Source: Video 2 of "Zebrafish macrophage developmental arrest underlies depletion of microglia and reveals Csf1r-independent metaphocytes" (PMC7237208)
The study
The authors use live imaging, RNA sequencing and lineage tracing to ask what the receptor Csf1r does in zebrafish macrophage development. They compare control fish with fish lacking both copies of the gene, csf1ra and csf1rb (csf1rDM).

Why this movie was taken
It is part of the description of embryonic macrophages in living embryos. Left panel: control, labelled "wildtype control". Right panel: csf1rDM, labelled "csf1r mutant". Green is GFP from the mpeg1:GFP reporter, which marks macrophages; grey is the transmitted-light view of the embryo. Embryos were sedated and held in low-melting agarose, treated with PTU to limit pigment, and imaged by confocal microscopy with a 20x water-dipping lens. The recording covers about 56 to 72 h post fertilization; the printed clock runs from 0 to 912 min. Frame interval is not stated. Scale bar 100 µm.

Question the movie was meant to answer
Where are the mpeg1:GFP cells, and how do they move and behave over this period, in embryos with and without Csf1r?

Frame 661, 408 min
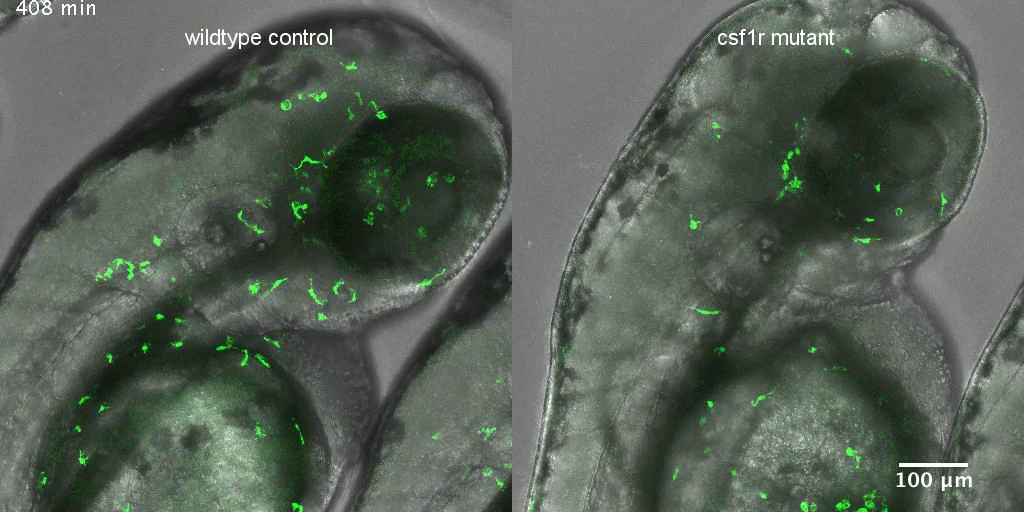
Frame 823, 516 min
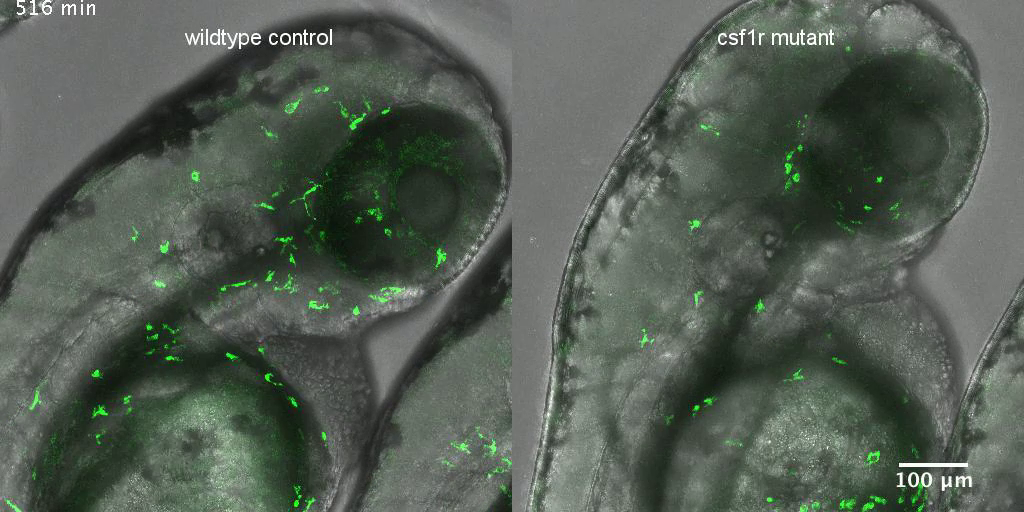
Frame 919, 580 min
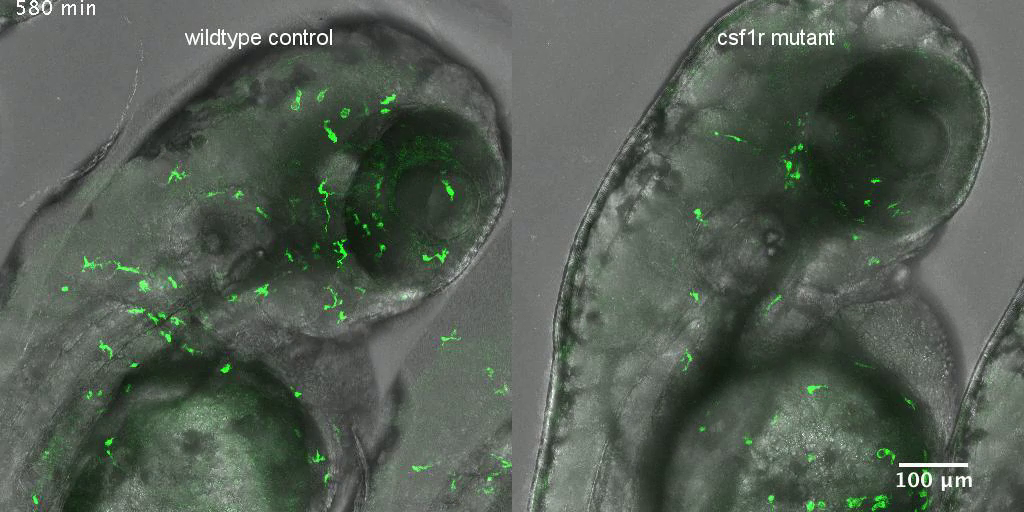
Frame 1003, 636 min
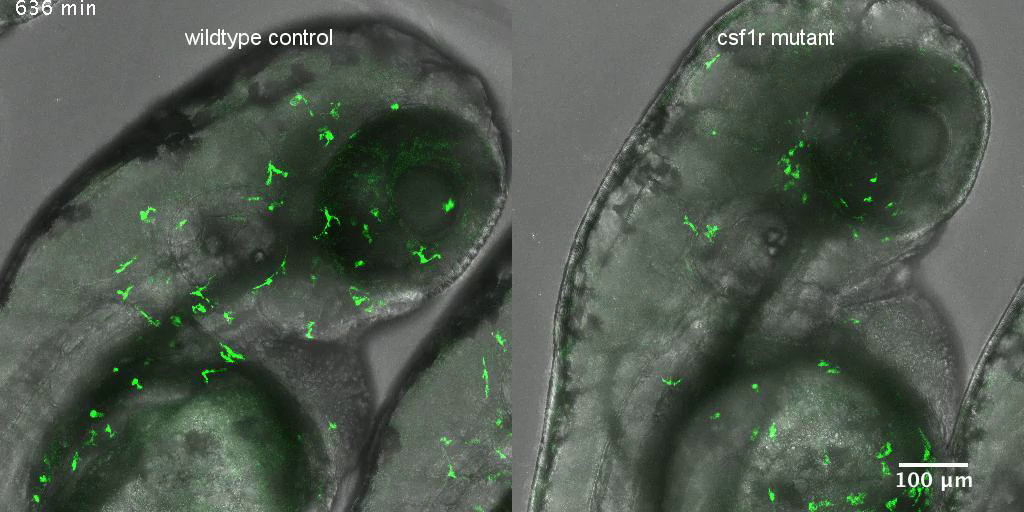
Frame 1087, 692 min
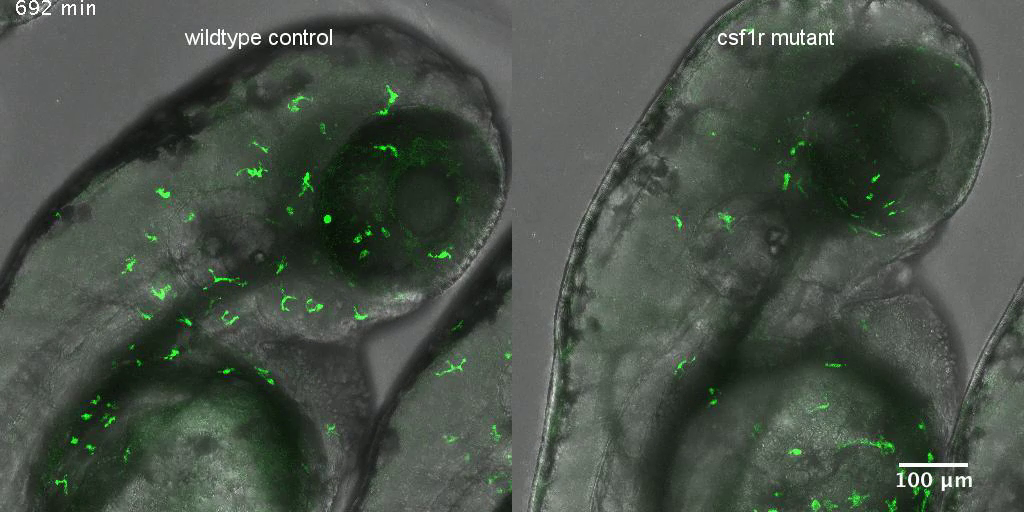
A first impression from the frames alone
Macrophages without Csf1r build up on the yolk while the midbrain stays almost empty. Seen: mutant and control yolk start with about ten mpeg1:GFP bodies each. From about 300 min bright bodies collect on the lower mutant yolk, are crowded by 408-516 min, and number about 16 later. Through the same hours the mutant midbrain gains only single visitors. Known: loss of the Csf1r ligand Il34 leaves more macrophages at their source. Inference: the head deficit may be partly a failure to leave the yolk, because cells accumulate at the source while basic crawling is intact. Expansion on the yolk, or entry from below the field, would look the same.

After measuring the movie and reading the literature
Mutant macrophages sit at the yolk's lower edge
In the one filmed fish lacking the Csf1r receptor, slow-moving immune cells collected at the lower right of the visible yolk while few reached the midbrain, but some came from outside the view and the movie does not show that they were held back from leaving.

Two tests speak first against the wider reading. Leaving the yolk, which the interpretation needs, does not differ here: 0 of 99 mutant and 1 of 122 control track fragments cross outward (short fragments, weak test). And the paper's yolk counts at 52 hpf are lower in mutants, not higher. Whole-yolk counts over time, photoconversion and further embryos at this age are not available.

The narrow observation is real in the one mutant filmed. Bodies on the visible yolk rise from 9.5 to 16.6 per frame, against 9.5 and 9.5 in the one control, with a control peak of 12.4 between. The rise holds at three thresholds. The lowest strip goes from 2 to 7.4 bodies and then drops to 5.1; it starts near 80 min, not 300. The mutant midbrain averages two bodies or fewer, though control midbrain also falls, from 6.9 to 3.5.

The cells that collect are slow. In the lower-right zone 46 of 62 mutant track fragments move less than 6 px in about 28 min, against 4 of 21 in the matched control zone and 12 of 46 in the upper-left mutant yolk. So crawling is intact in only part of this yolk. The slowness is there from the start: medians of 4.6, 4.1 and 3.1 px overlap, so I withdraw a developing arrest. The rise in mask overlap fits more slow cells being present. Apparent swelling is also withdrawn: GFP brightened and control cells began larger.

Some cells come from outside the field: 15 of 48 new tracks in the zone start at the bottom edge; 33 do not, partly because lost tracks restart. Surface sliding of about 15 px helps. No clear division was seen in the strips viewed, as the paper reports. The first reader's refuting condition, cells arriving from outside, is therefore partly met.

Video 1, an earlier age, does not repeat it: mutant yolk bodies fall there. Fig. 1C is compatible but carries no time.

Failure to leave the yolk is the source paper's conclusion and is known for il34 mutants (PMC6451432); slow yolk macrophages are known for dock8 (PMC9386030). What remains is a slow zone in one fish. Its cause is untested.

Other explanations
Entry or surface sliding alone (about 20%): yolk texture drifts only -1.7 px vertically, but the body edge moves -17 px and parked cells rise about 15 px. Explains part of the lower-strip count; not the slow movement.
Brightness, focus or depth (about 15%): for, mutant peak GFP rises 96 to 129 and the rise is steepest at the highest threshold; mpeg1.1 reads are higher in mutants at 50 hpf (Fig. 2D). Against, the rise holds at all thresholds, individual entries are followed, and texture also falls late in control.
Local debris or dying cells in this one fish (about 10%): for, ring-shaped cells at one site. No marker.
Division (about 5%): no clear division in the strips viewed at 64-216, 220-408 and 396-556 min; the paper scores none at 56-72 hpf, n=3. A pairing at 220-224 min is unresolved.

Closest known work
PMC7237208 (source, opened): same movie; failure to leave the yolk, reduced migration, no division. Left over: local time course and the slow zone.
PMC6451432 (il34 mutant, opened): nearest separate paper. Macrophages largely fail to leave the yolk, head macrophages down more than 80%, yolk number and morphology normal at 2 dpf. Differs: ligand mutant, cells still divide, no slow zone found in passages read.
PMC9386030 (dock8, opened): slower macrophages on the yolk at 3 dpf and poorer brain colonization. Same kind of yolk motility defect, different gene.
PMC8651297 (opened): Il34-Csf1r starts movement from yolk to brain and retina; cites Herbomel 2001 and Wu 2018, neither opened.
PMC9288387 (opened): heterozygous csf1ra variants, normal yolk macrophage numbers and able to colonize brain.
PMC8214733 (ccdc103, abstract only): rounded, poorly migrating myeloid cells.
What is left as new: slow cells confined to one yolk zone in one csf1rDM fish.

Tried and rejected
First report's claim of progressive regional motility arrest: withdrawn after per-track test. Claim of swelling: withdrawn as confounded by brightness and larger control cells. Exit difference: not found. Progressive head arrest: not claimed; mutant head overlap is flat (0.61 to 0.66) although tracked displacement falls 5.4 to 1.4 px, and long-occupied head sites do not separate the genotypes (3-8 mutant, 1-10 control). First yolk masks missed the control rim, enlarged in a check. First tracker picked up control autofluorescence, replaced.

